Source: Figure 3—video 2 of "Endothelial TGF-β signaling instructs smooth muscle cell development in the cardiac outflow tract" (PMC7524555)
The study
The authors remove or block the TGF-β receptor Alk5 in zebrafish embryos and larvae and examine how the cardiac outflow tract (OFT), which connects the heart to the great arteries, is built.

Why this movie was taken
It follows a marked endothelial cell when Alk5 is blocked; a companion movie shows a DMSO-treated control. The fish is Tg(fli1a:Kaede), with the photoconvertible protein Kaede in endothelial cells, and was kept in Alk5 inhibitor (2.5 µM) from 36 hours post-fertilization (hpf). Endothelial cells in the OFT region were photoconverted with a 405 nm laser at 54 hpf. Magenta is photoconverted Kaede; grey is presumably the unconverted Kaede. A thin line coloured by time (blue early, red late) appears to be the cell's track. Confocal stacks were taken every 45 min from 56 to 74 hpf in a live fish under light anaesthesia; the printed clock runs from 0 to about 16 h. Single panel; the printed scale bar changes (20 µm in the first frame, 15 µm in the last), so the magnification or view changes. "OFT" is labelled in the last frame.

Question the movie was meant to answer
How do the position and shape of a marked OFT endothelial cell behave over time when Alk5 is inhibited?

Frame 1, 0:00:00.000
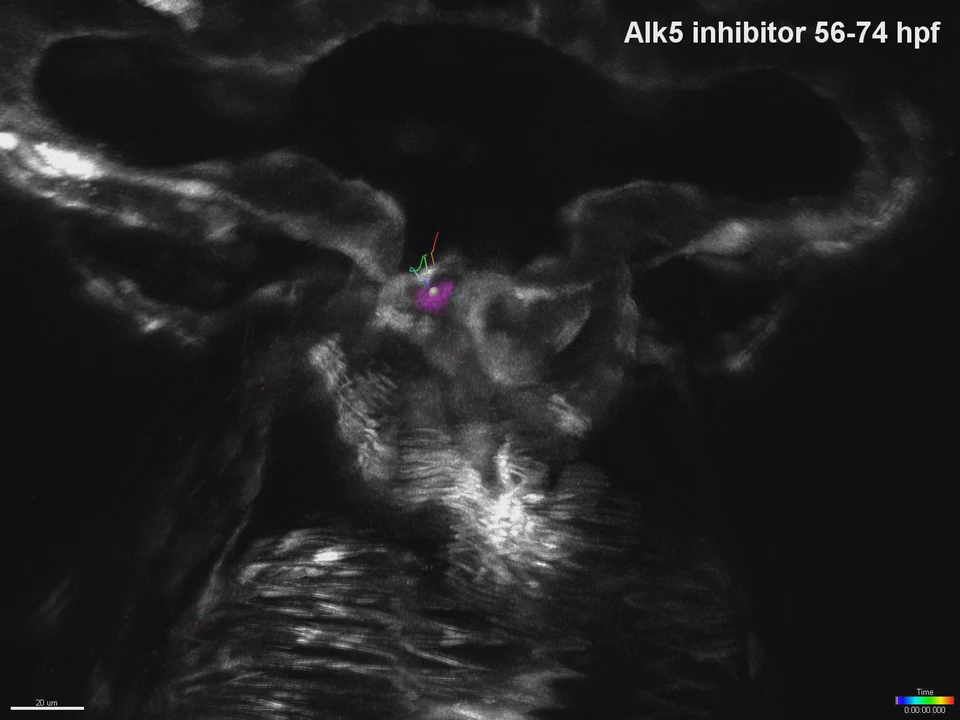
The outflow tract is the short vessel that carries each ventricular beat into the ventral aorta and pharyngeal arch arteries. Endothelium lines it, matrix surrounds that lining, and smooth muscle is later recruited outside it to cushion the pressure pulse. TGF-β ligands normally signal through the type I receptor Alk5, which phosphorylates Smad2/3 and alters genes for matrix, adhesion and migration. Here the kinase has been inhibited for about 20 hours, so the experiment asks whether an endothelial cell still keeps its place and shape without that signal.

The heart is evidently beating: the ventricle and proximal outflow tract break into jagged stripes because they move during the laser scan, so these are not muscle fibres. Blood flow itself is not reported. Fli1a-driven Kaede outlines the outflow endothelium and, probably, the arch vessels running to both sides. One cell carries photoconverted Kaede, a lasting mark because the conversion is irreversible. It sits at the distal outflow tract, near the arch vessels, and is compact, about 10 µm across, with no obvious long protrusion. The track, already drawn in full, ends roughly 15 µm farther from the ventricle, so net distal displacement is expected, whether by crawling or by being carried with growing tissue.

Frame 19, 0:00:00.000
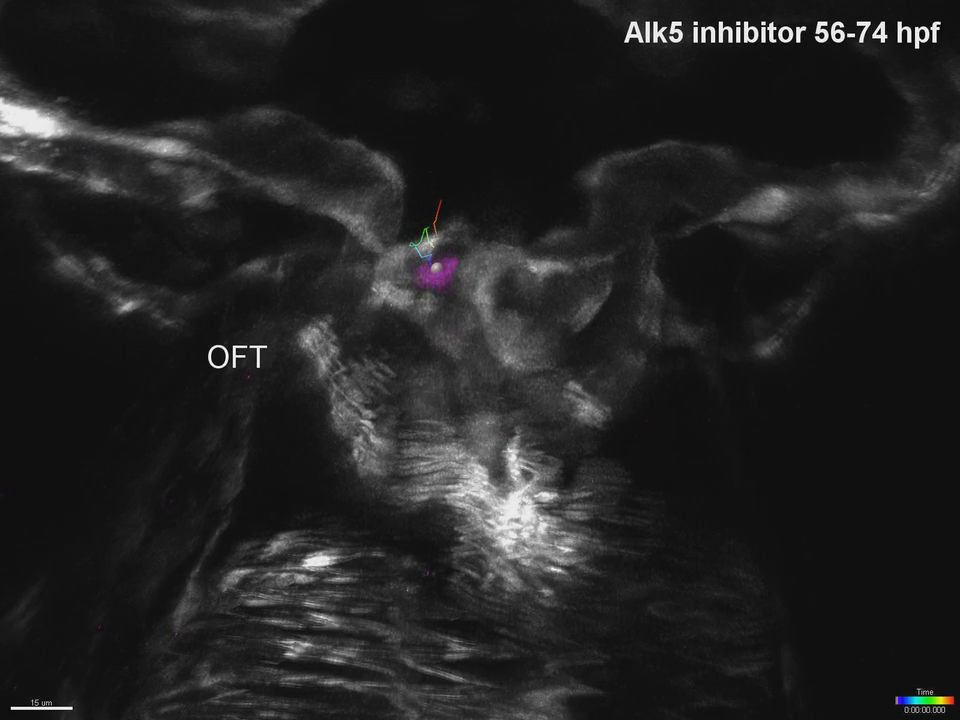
The outflow tract has not changed: the clock is still at zero, and the arch vessels, outflow endothelium and beating ventricle only spread apart together as the view magnifies. The photoconverted cell keeps its place among its neighbours at the distal outflow tract and is still compact, about 10 µm across, so nothing here yet shows how it behaves without Alk5 activity.

The enlarged track does add something about what lies ahead. The cell's early and middle path doubles back within several micrometres, and most of the outward gain, away from the ventricle, comes in the late part, which runs fairly straight. That pattern could mean the cell first shuffles locally within the endothelial sheet and later migrates distally. Growth of the tract or drift of the live fish could also carry it, and only comparison with neighbouring endothelium as the clock runs can separate these.

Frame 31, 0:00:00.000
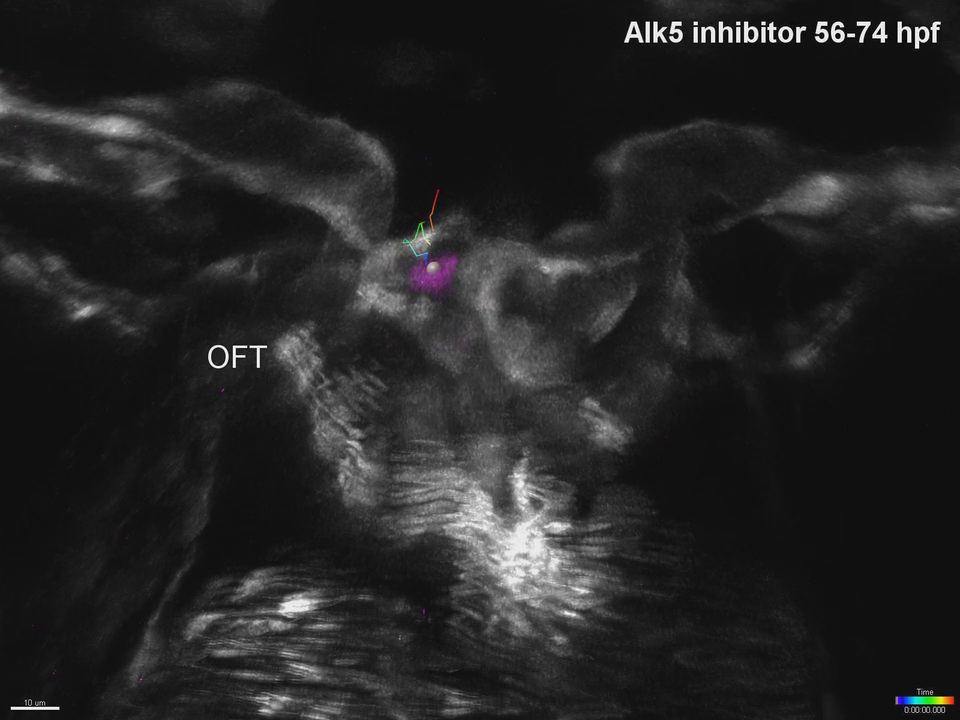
No biological time has passed. The clock still reads zero, and even the beat-induced stripes across the ventricle and proximal outflow tract are the same, so this is one scan shown at higher magnification. The photoconverted cell's apparent move relative to the frame is shared with its neighbours, and it remains about 10 µm across, compact and without a clear protrusion. Nothing here yet bears on Alk5 inhibition.

The closer view does show that the distal outflow endothelium around the cell is far less broken up by the heartbeat than the wall nearer the ventricle. That wall probably moves less with each beat, so the cell's outline can be trusted here. If it later elongates or leaves the neighbours it now touches, that would more likely be a real change than a motion artefact.

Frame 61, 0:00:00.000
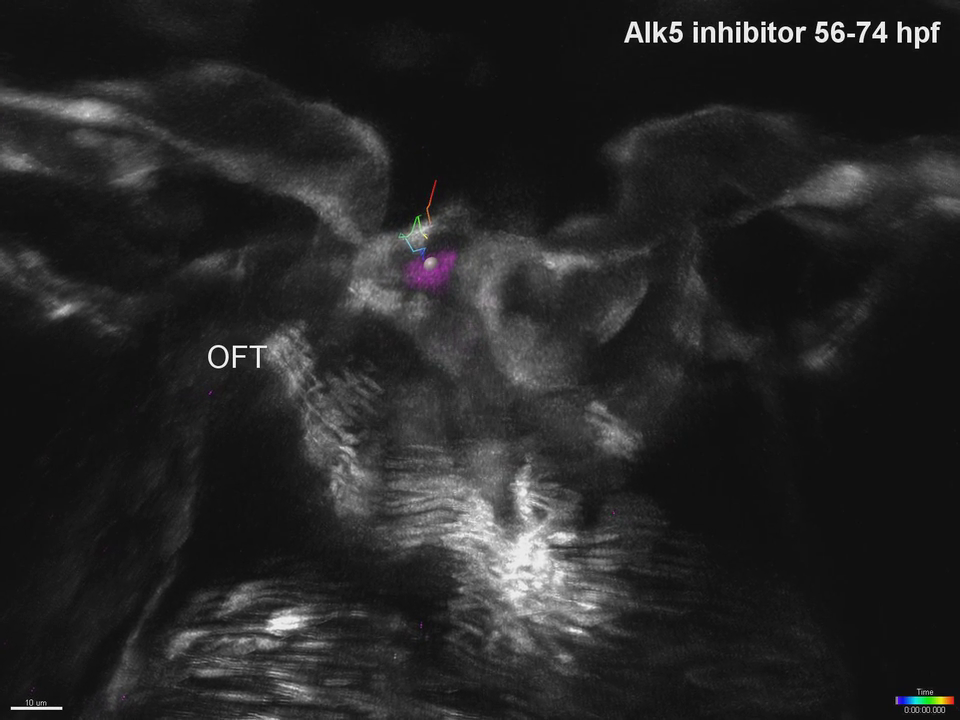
The outflow tract is unchanged, because the clock is still at zero and the same scan is only enlarged slightly. The beat-torn pattern of the ventricle and proximal wall is identical, and the arch vessels, outflow endothelium and marked cell all spread apart together. There is still no evidence about how the cell behaves without Alk5 activity.

The frame does fix the starting state. Strong photoconverted Kaede is confined to one compact patch, about 10 µm wide and slightly shorter along the tract, so the cell starts with no visible stretch toward the arch vessels. A thin extension running in depth could be hidden in this view. The OFT label lies beside the pulsating wall nearer the ventricle, which supports placing the cell at the tract's distal end, probably close to where it joins the ventral aorta. Further distal movement could therefore carry it toward or past that boundary.

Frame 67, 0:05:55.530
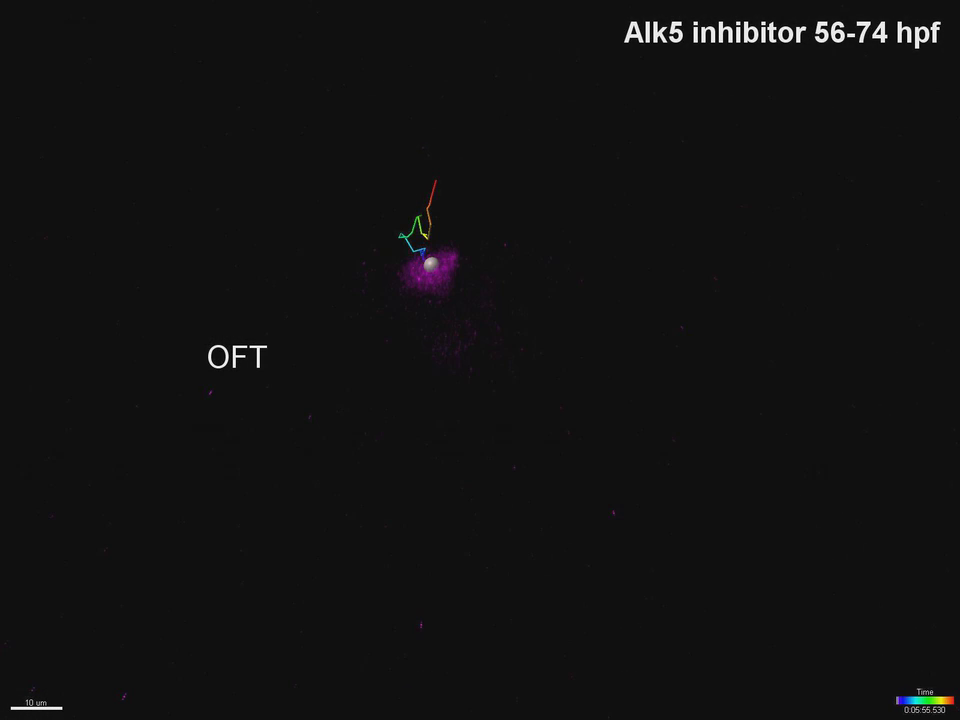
The marked endothelial cell has kept its place and compact shape at the distal outflow tract. The clock has advanced only about 6 minutes, far less than the 45 minutes between stacks, so this is probably still essentially the first time point and says little about Alk5 inhibition. The neighbouring endothelium has not died or lost Kaede: the whole unconverted signal, ventricle and arch vessels included, vanishes at once, as when a display channel is hidden. The cell's slightly wider, softer edge probably comes from the same display change rather than spreading.

With that signal gone, a very faint haze of photoconverted Kaede shows roughly 10–15 µm toward the ventricle. It may be a weakly converted neighbour or background, and it is not visibly joined to the cell by a process. While the surrounding endothelium stays hidden, the comparison I proposed earlier cannot be made, so later displacement alone would not distinguish crawling from tissue growth or drift.

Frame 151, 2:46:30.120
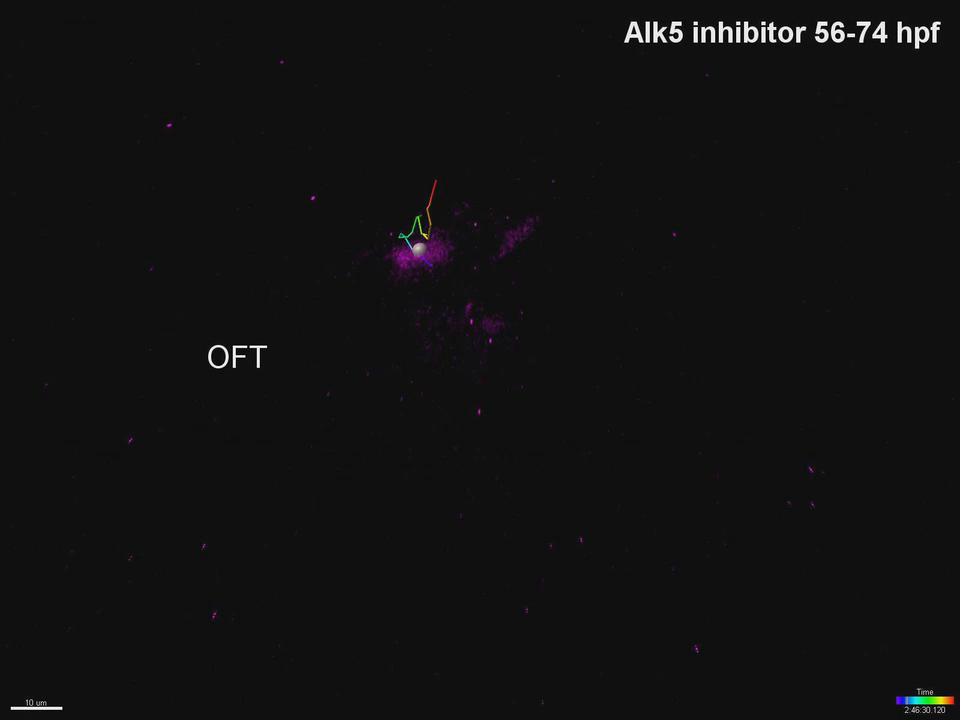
With Alk5 inhibited, the marked endothelial cell has shifted only about 4 µm distally, away from the ventricle, in roughly 2.7 hours. It remains one compact patch with no clear protrusion. The patch is now somewhat dimmer, wider across the tract and shorter along it, about 12 by 7–8 µm. Modest flattening or rotation within the beating wall could explain this; division is not supported.

Two fainter patches have emerged separately from the cell: an oblique one about 20 µm to its side, and another toward the ventricle within the earlier haze. They are probably neighbouring endothelial cells with little converted Kaede, perhaps converted by stray light, rather than daughters or processes of the marked cell. They offer a weak reference I said was missing: neither clearly shares the cell's distal shift, which argues slightly against whole-fish drift. The displacement is small, however, and local tissue deformation remains as plausible as crawling. Without the control, none of this can be assigned to loss of Alk5 activity.

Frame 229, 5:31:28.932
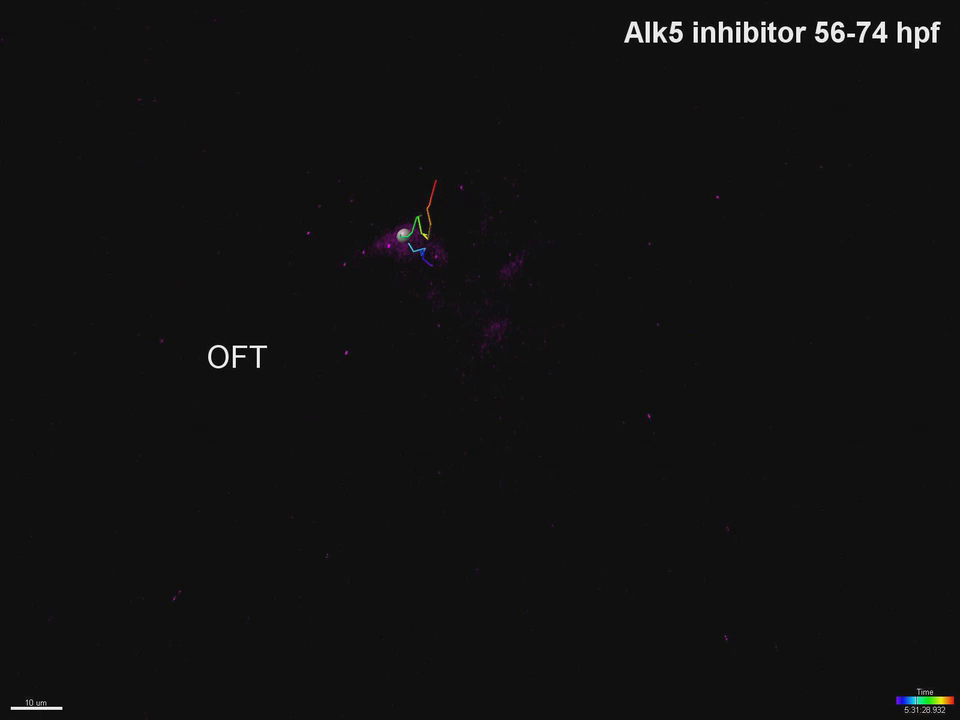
The marked endothelial cell stays almost in place for about two hours under Alk5 inhibition, wobbling by 1–2 µm, then its tracked position shifts about 3–4 µm, distally and sideways, between the last two scans. That is about 8 µm net from the start. The local shuffling predicted from the early track therefore holds, and the cell remains in the distal outflow region.

With that shift, the patch of photoconverted Kaede dims and becomes a flatter wedge, about 14–15 µm across, tapering on the side away from the faint neighbours. The taper was already faintly present in the preceding scan, so the cell could be gradually extending a short edge. Tilting in the curved, beating wall or loss of signal at its margins would look similar. No separate daughter appears.

The fainter patches do not share this step: the oblique one now lies several micrometres nearer the ventricle, and the other barely moves. If they are the same neighbours throughout, whole-fish drift becomes less likely, leaving crawling or local wall deformation.

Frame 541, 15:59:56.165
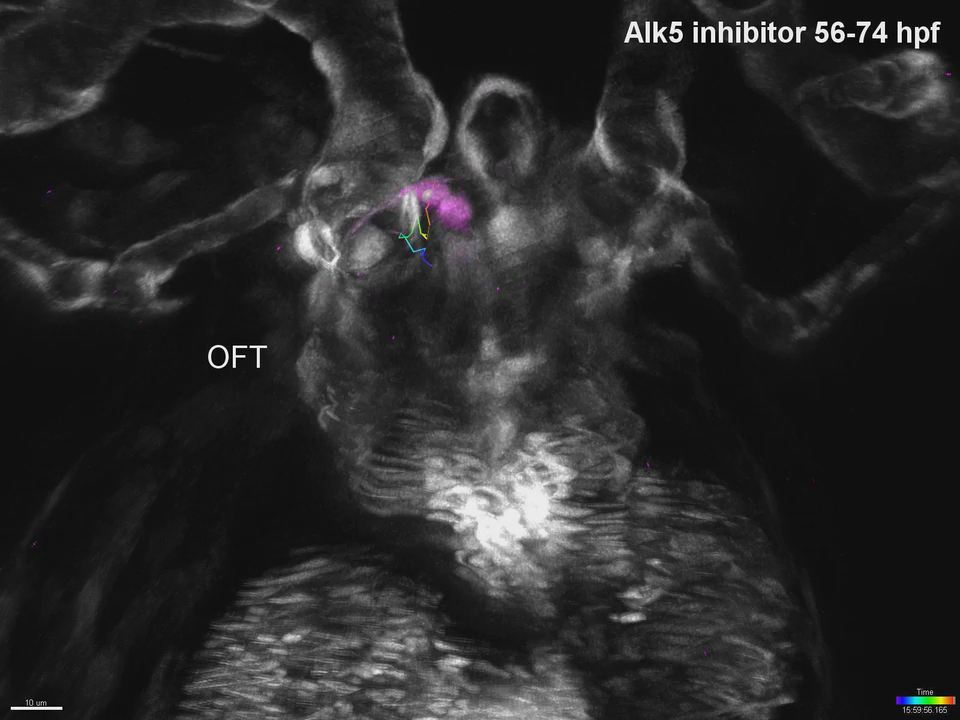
With Alk5 inhibited, the marked endothelial cell grows a thin process and ends beside the base of an arch artery, with its tracked centre about 13–14 µm from its start. The process appears early: by about 7 h a faint arm reaches sideways toward the tract's side wall, and it is seen repeatedly until the end, finally about 13 µm long. The cell meanwhile makes a distal excursion of about 4 µm, comes back by about 12 h, then advances another 7–8 µm before the last scan, at roughly 2–3 µm per hour.

The process precedes this advance and points across the path, so it is more likely an attachment or a side extension than a tail left behind. In the last scan a cleft divides the body into two lobes where the preceding scan showed one wedge; folding of one cell or an overlapping or daughter cell could explain it. Photoconverted Kaede brightens gradually from about 9 h, not only when the display changes; orientation, depth or further conversion are possible.

The surrounding endothelium, visible again, weakens the case for crawling. The bright proximal wall has also shifted distally, so the cell has gained only about 3 µm on it (roughly 59 to 62 µm). Much of the displacement is therefore probably tissue remodelling, tilt or drift, although that landmark is imperfect.

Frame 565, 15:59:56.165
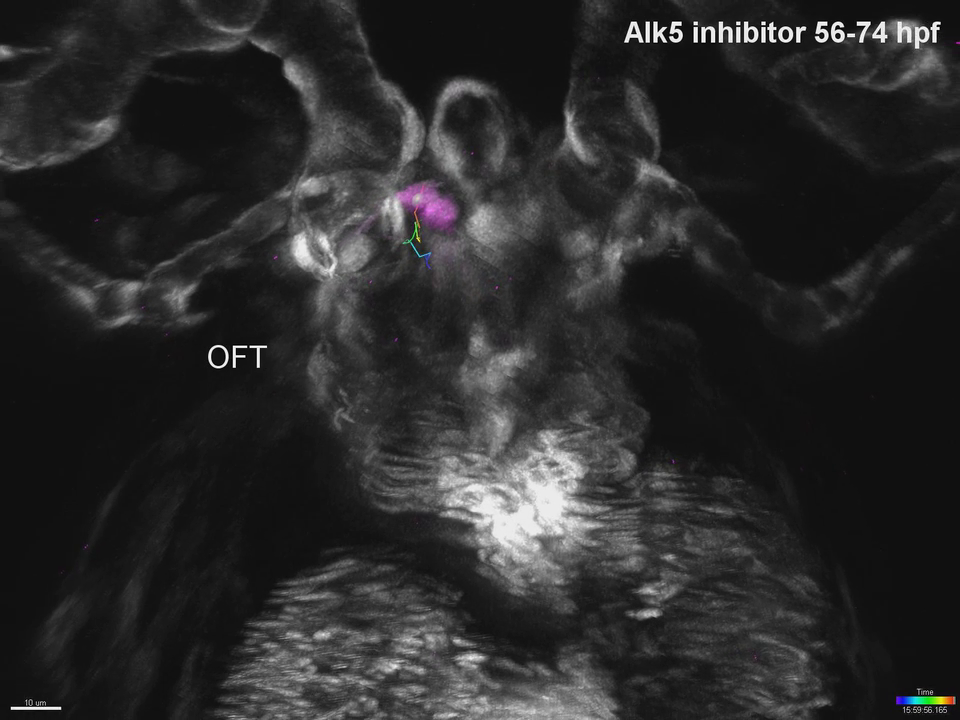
The outflow tract and the marked cell have not changed: the clock is stopped and the beat-torn pattern of the ventricle persists, while near and deep structures slide past one another as the reconstructed volume turns.

The turn does test the earlier reading. The distal advance survives it, so it is not an artefact of one viewing angle. The path shifts sideways with the tilt, however, so part of the movement runs in depth, and my earlier distances and speeds are projected minimum values. The two lobes stay joined, consistent with one irregular cell or two tightly apposed cells; division is still unproven. The thin process looks shorter and fainter, probably because it is foreshortened or masked by overlying endothelium, not retracted.

The cell and the bright endothelial fold beside it change their spacing, suggesting different depths. The cell therefore lies near the arch artery base, but I cannot say it is part of that wall.

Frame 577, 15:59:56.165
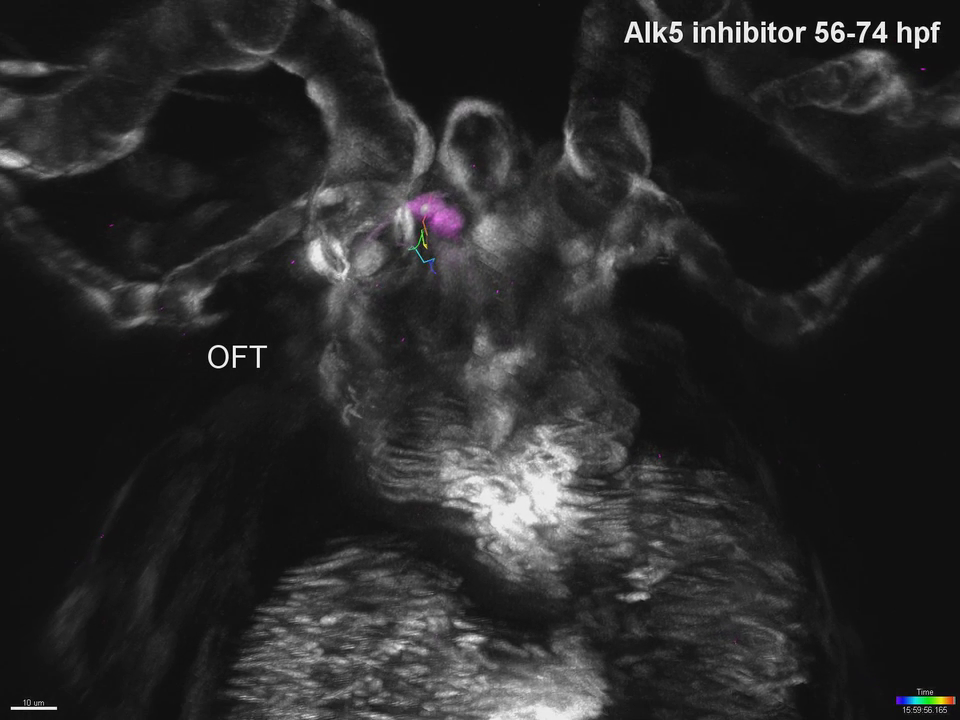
The outflow tract and its marked endothelial cell remain as they were at about 16 hours. The clock is stopped, the ventricle keeps the same beat-torn pattern, and the arch vessels only shift against deeper structures as the volume turns and shrinks slightly in view.

This angle supports the earlier reading of the thin process. It remains visible, running from the cell past the bright endothelial fold toward the side wall, and it is interrupted mainly where that fold overlies it, so its partial fading was a matter of viewing angle, not retraction. The cell thus ends with a broad body and a slender extension, unlike its compact start. Because the process lies across the direction of displacement, it may anchor the body to the side wall, though the stills cannot show whether it pulls or is stretched.

The two lobes still touch, leaving division unresolved. Net distal displacement remains about 14 µm in projection. Under Alk5 inhibition this cell can therefore change shape, and its position in the view changes too, but part or all of that may be shared with the surrounding tissue.

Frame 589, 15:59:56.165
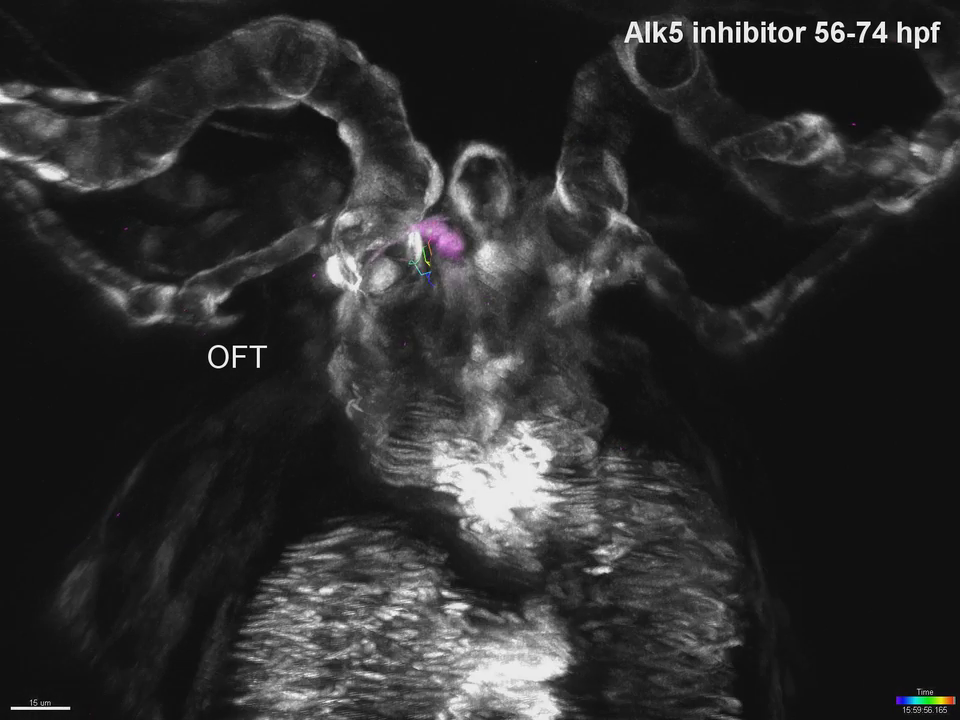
The outflow tract does not change here: the clock is still at about 16 hours, the ventricle keeps the same beat-torn pattern, and the volume only tilts and shrinks in view. The brighter proximal wall, where endothelium now stacks up along the line of sight, is therefore not a rise in Kaede.

From this angle the marked cell's two lobes form one continuous curved body, about 14 µm long, with a shallow notch but no gap. One bent cell and two tightly apposed cells would both look like this, so division stays unresolved. The thin process is still faintly visible toward the side wall, so the body-plus-extension shape survives another viewpoint.

Net distal displacement now projects to about 12 µm, less than before, again because part of the path runs in depth. Under Alk5 inhibition, the cell has lost its compact shape and lies by an arch artery base, but it has barely gained distance from the proximal wall. In the companion DMSO movie the marked cell moves about 33 µm distally and ends elongated along the tract. That contrast fits Alk5 activity promoting directed distal movement and alignment, but one cell in each condition, starting at different places, cannot establish it.

